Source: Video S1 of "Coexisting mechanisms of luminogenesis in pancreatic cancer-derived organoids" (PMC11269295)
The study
The authors grow branched organoids in collagen I gels from primary mouse pancreatic ductal adenocarcinoma (PDAC) cells (Ptf1a-Cre/+; Kras-G12D/+). They film them for days and ask how the solid branches become hollow, that is, how lumens form.

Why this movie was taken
It is part of the basic description, by long-term live imaging of many organoids before and during the lumen formation phase. It shows part of one organoid at about day 10-13 after seeding; no drug treatment is mentioned. It is a single bright-field plane, drift-corrected, so black borders may appear at the frame edges. There is no fluorescent marker; grey levels only show how light passes through the sample. One panel. One image every 80 min 59 s; the printed clock (hh:mm:ss) runs from 00:00:00 to 40:29:30 over 31 frames. Scale bar 100 µm.

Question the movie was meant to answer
What changes, if any, occur in the shape and interior of the organoid's branches during this period, where and when, and how do any cavities look in bright field?

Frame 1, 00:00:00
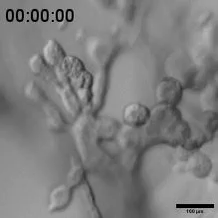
This organoid is a multicellular epithelial tree that mouse PDAC cells carrying oncogenic Kras have built inside collagen I. In such gels, cells first invade collectively as branches elongate; after about day 9 the branches stop elongating, widen and contract the matrix while their tips round up into buds, and microlumens then nucleate along internal "fault lines", swell and fuse [PMC9445099]. Small cavities could open by secretion and osmotic swelling, by cell rearrangement or by death of inner cells; the movie asks where and when cavities appear, and whether branch shape changes with them.

At the start, branching is already well advanced. A broad trunk, roughly 150 µm across, gives rise to a fan of slender stalks ending in buds, and to a thicker, lobed arm bearing round buds about 60 µm wide. The lumpy, granular surface of the sharpest buds suggests packed, bulging cells. The arm's upper lobe looks smoother, with a thin pale rim, but the light gives nearly every bud one pale flank and one dark flank, so a pale rim alone does not show a cell wall around a lumen. The pale area under the arched arm is collagen outside the epithelium. The tissue therefore looks mostly solid, though small or out-of-plane cavities could escape a single unlabelled plane, and the trunk is too blurred to judge.

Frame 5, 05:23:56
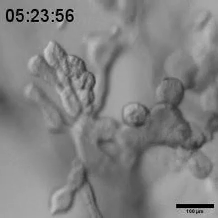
The epithelium is changing shape without elongating: the fan's tips stay within a few micrometres of where they began over five hours, while the thick arm rounds out. Its notched outer flank becomes a smoother, nearly straight slope and the boundaries between its lobes soften, whereas its far end stays a narrow, rough neck. On the lower side branch, the constriction between the two swellings widens slightly, from about 20 to 24 µm, making a more continuous cord. Both changes build gradually.

Cells probably slide past one another and tighten their shared outer surface under actomyosin tension, but fluid pressure from within could also push the notches out. The arm's upper lobe offers no clear sign of a new cavity: the thin pale rim it had at the start is no stronger, and its smooth interior starts to merge with the granular mass of the lower lobe as the boundary between them dissolves. The round bud beyond it looks slightly less grainy, which a small focus shift could produce. The sharpest fan buds remain lumpy and apparently solid, with cells shifting within them.

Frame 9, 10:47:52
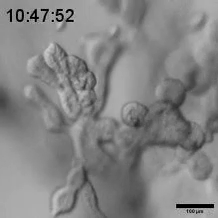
The epithelium is remodelling most abruptly at the far end of the thick arm, where the narrow, rough neck swells into a rounded, granular bud, mostly after about 8 h. Local growth or cells moving in from the arm could fill it, as could fluid pressure from behind. Its grainy texture favours packed cells over an open cavity, though part of the bud may have risen into the focal plane. Thickening is also under way elsewhere: the slender stalk beside the lower side branch has widened from about 15 to 25 µm since the start, and a basal stalk of the fan bulges while a faint inner line begins to follow its outer flank.

In the arm's upper lobe, the pale rim becomes a curved band, roughly a cell layer thick, that now has a darker inner edge. This supports an epithelial wall separating from the core. But the core has turned coarser, so cells or debris may fill it, or the wall above or below may show through.

A dark spot gathers and persists at the base of the neighbouring round bud, possibly dense or dying cells. The fan's tips still barely advance, so reshaping continues without elongation.

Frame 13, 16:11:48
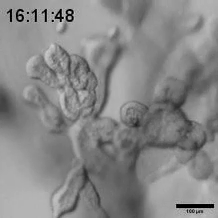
The epithelium keeps smoothing and thickening rather than elongating, with signs that its interior is reorganising. On the lower side branch, the constriction widens steadily, from about 29 to 43 µm, until it nearly matches the swelling beyond it and leaves one broad cord; from about 13:30 a faint line also runs along the cord's interior. Such a line could be the inner face of a cell layer or a cleft between two, like the "fault lines" that precede microlumens in these organoids [PMC9445099]. The slender stalk beside it widens further, to about 30 µm.

In the fan, the tips stay put while the buds and basal stalks plump out. Most cells still look packed, but in one basal stalk the inner line becomes a curved contour between a smooth pale rim and a textured core, a first hint of a wall there.

The arm's upper lobe keeps its curved rim while its core becomes paler, and dark granules gather where it meets the end bud. This fits a cavity joining the two as cells rearrange or die at the junction, but packed cells or a fold remain possible. The neighbouring round bud now has a clearer rim around a coarse core, suggesting a wall separating from inner cells or debris.

Beneath the arm, a pale band gradually links the end bud's base toward the trunk. My earlier reading of everything there as collagen is now uncertain: it could be tensioned matrix, or the edge of a thin-walled, out-of-focus epithelial compartment.

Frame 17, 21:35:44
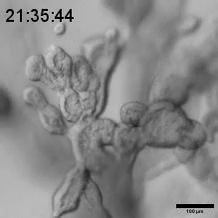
Lumen-like organisation is spreading through the fan from the basal stalk where it first showed. From about 17:30, the central bud develops a persistent curved inner contour that sets an outer rim apart from an oval core, and the next bud shows a similar oval, while the basal stalk's own contour keeps sharpening beside a second textured oval. Cells are probably polarising into a wall around small cavities, which secretion or loss of inner cells could enlarge. The cores remain textured, so they may still hold cells or debris.

In the lower side branch the inner line becomes sharper, running lengthwise near the middle of the cord, as expected of a long cleft or of a wall around a narrow cavity; the cord itself has nearly stopped widening. In the thick arm, the curved rim sharpens early and persists around a more even core, while the granules at the end-bud junction thin out only slightly, favouring continuity between the two compartments without proving it.

The fan's tips still do not advance. Because the fan's outer buds sharpen while a lobe behind the arm blurs, a change in depth could reveal some existing walls.

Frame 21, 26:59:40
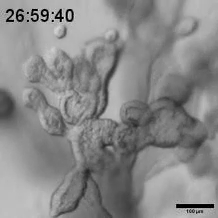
Cavity formation now looks most convincing at the base of the fan. Two textured ovals lay side by side there, and from about 23 h the boundary between them breaks up, leaving a short spur that persists at the core's upper edge, while the oval with the sharper rim rounds out into a single broad core. Small lumens have probably merged and expanded as cells between them rearranged, died or were pushed aside by fluid; in these organoids microlumens are known to swell and fuse [PMC9445099]. One compartment overlapping another in depth could also mimic this, because the second oval blurs at the same time.

The round bud on the arm follows a similar course: its coarse core gives way to a smoother interior under a distinct inner arch by about 24 h, supporting a polarised wall around a clearing space. The thick arm's core also becomes slightly paler. The lower side branch does not: it keeps its long inner line but darkens as a whole while the collagen on its outer side stays bright, so either its tissue is becoming denser or out-of-focus cells shade it.

The fan's tips still do not advance. The next fan bud's oval fades as that bud blurs, so I cannot say whether its possible cavity persists, whereas the trunk's granular surface sharpens, probably through a depth change.

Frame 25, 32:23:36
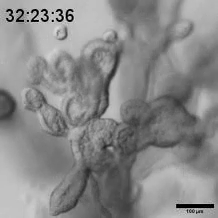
The tallest fan bud, at the fan's edge facing the thick arm, now shows the wall-and-core organisation seen earlier at the fan's base. Its faint outer arc gradually becomes a continuous curved band, about 20 µm thick, around a sharper inner contour, as expected of a polarised epithelial wall bordering a cavity. From about 31 h a small rounded body appears within the core. It could be a shed or dying cell left in a lumen, though a cell in the wall above or below could look the same. The bud hardly enlarges, so its wall may simply be coming into focus.

The fan's basal compartment keeps its rim and pale core, so that possible lumen has lasted over nine hours. The lower side branch rounds at its pointed tip and darkens further. Its inner line stays, becoming a shorter, ragged dark seam near the middle of the cord, which fits a persistent narrow cleft, or cells and debris lined up along one, better than a cavity opening wide. The arm's round bud loses its inner arch as the whole arm blurs, which does not show collapse. The fan's tips still do not advance.

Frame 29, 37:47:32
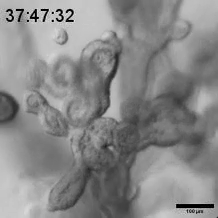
The fan's edge bud is keeping its wall-and-core architecture rather than inflating. Its outer surface sharpens into a continuous line, and the wall remains about 20-25 µm thick around a stable inner contour, which strengthens the case for an epithelial layer around a lumen. The small rounded body has stayed in nearly the same place for over five hours, so if it is a shed or dying cell, it is probably attached or held in viscous contents; a cell in the overlying wall still fits.

A similar pattern may be starting in the small end bud of the fan's outermost lower branch. Its lumpy interior gives way from about 35 h to a rounded inner contour, roughly 30 µm across, possibly a new small cavity but also possibly a single large cell or a depth change.

The fan's basal compartment becomes rounder in outline but blurs. The lower side branch blunts and slightly shortens, consistent with continued rounding under surface tension. The arm blurs further, leaving its cavities unresolved.

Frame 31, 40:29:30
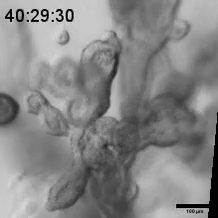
The epithelium is mostly holding its shape while the contents of its compartments shift. In the fan's edge bud, the wall stays about as thick and the outline does not swell, but the small rounded body loses its outline by 40:29 and the core becomes a cluster of finer granules. A dying cell may be breaking up in the lumen, though rearranging cells or a slight depth change could do the same. The lower side branch keeps its dark inner seam along the middle of the cord, so a narrow internal cleft remains plausible but has not opened into a wide cavity. In the outermost lower bud, the rounded contour, just under 30 µm across, persists around a pale interior with a darker mass at one side; this modestly strengthens the case for a small cavity there, although a single large cell could still look like this.

The fan's basal compartment keeps its rim and pale core, and the arm is essentially unchanged. Across the movie, branches round and thicken with little elongation, while probable lumens appear at different times in separate compartments, often with textured contents. A continuous hollow network is not demonstrated.

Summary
This mouse PDAC organoid is a branched epithelial tree in collagen. Over 40 hours its branches mostly rounded, thickened and reorganised inside rather than elongating, as known for such organoids after about day 9 [PMC9445099]. The thick arm lost its notched outline by about 11 h, when a rough neck at its far end had become a rounded bud. The constriction on the lower side branch widened steadily from about 20 to 43 µm by 16 h and about 50 µm by 22 h, its slender neighbour roughly doubled in width, and its tip later blunted. Cell rearrangement under actomyosin tension, internal fluid pressure or both could produce these changes.

Inner contours then separated outer walls from cores: in the arm from about 8-11 h and more clearly by 22 h, in a basal stalk of the fan from about 11-16 h, in the fan's central bud from about 17:30, in the arm's round bud by 24 h, and in the fan's edge bud by 32 h. Around 23-27 h, two compartments at the fan's base appeared to become one. The lower side branch instead kept a narrow inner seam from about 13:30 onward and darkened without opening wide. Lumens therefore probably arose locally and at different times, by cells polarising around spaces and perhaps by loss of inner cells. Secretion, polarity and death were not measured.

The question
The movie answers it partly. Shape change is clear: compare 00:00:00, 10:47:52 and 21:35:44 for the arm and side branch. Interior change is probable. Possible cavities look like pale or textured cores inside a rim roughly one cell layer thick, rather than empty, bright spaces. The best examples are the arm and fan at 21:35:44, the fan's base from 26:59:40, and the edge bud from 32:23:36 to 40:29:30. No compartment here distends its branch into a translucent, thin-walled sac, as the extreme "blow-up" organoid filmed in the same study does. Large depth changes, with the arm blurring as the edge bud sharpens, make onset times uncertain. The movie cannot prove open, fluid-filled lumens, a continuous network or a mechanism.

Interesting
1. A rounded body stays in the edge bud's core from about 31 h and gives way to granules by 40:29. It could be a dying cell breaking up in a lumen; confidence is low to moderate. Caspase-3/7 reporter imaging with a membrane label in 3D would test this, and caspase inhibition would show whether death is needed for clearing.

2. A small bud on a neighbouring structure shifts some 40-50 µm toward the fan, and a round body beyond the fan's tips moves about 30 µm closer to the organoid, while the fan's central tip draws back by almost 20 µm. The organoid may be pulling the collagen inward, as organoids at the thickening stage are known to do [PMC9445099], but uneven drift correction or rotation could mimic this; confidence is low. Beads in the gel, with and without myosin inhibition, would separate these.

3. The pale gap between lobes at the trunk narrows to a bright spot by 32:23. Neighbouring lobes may be closing over trapped collagen and fusing; confidence is low because focus sharpens there. Labelled collagen, laminin and membranes in 3D would show whether matrix remains or the epithelia join.

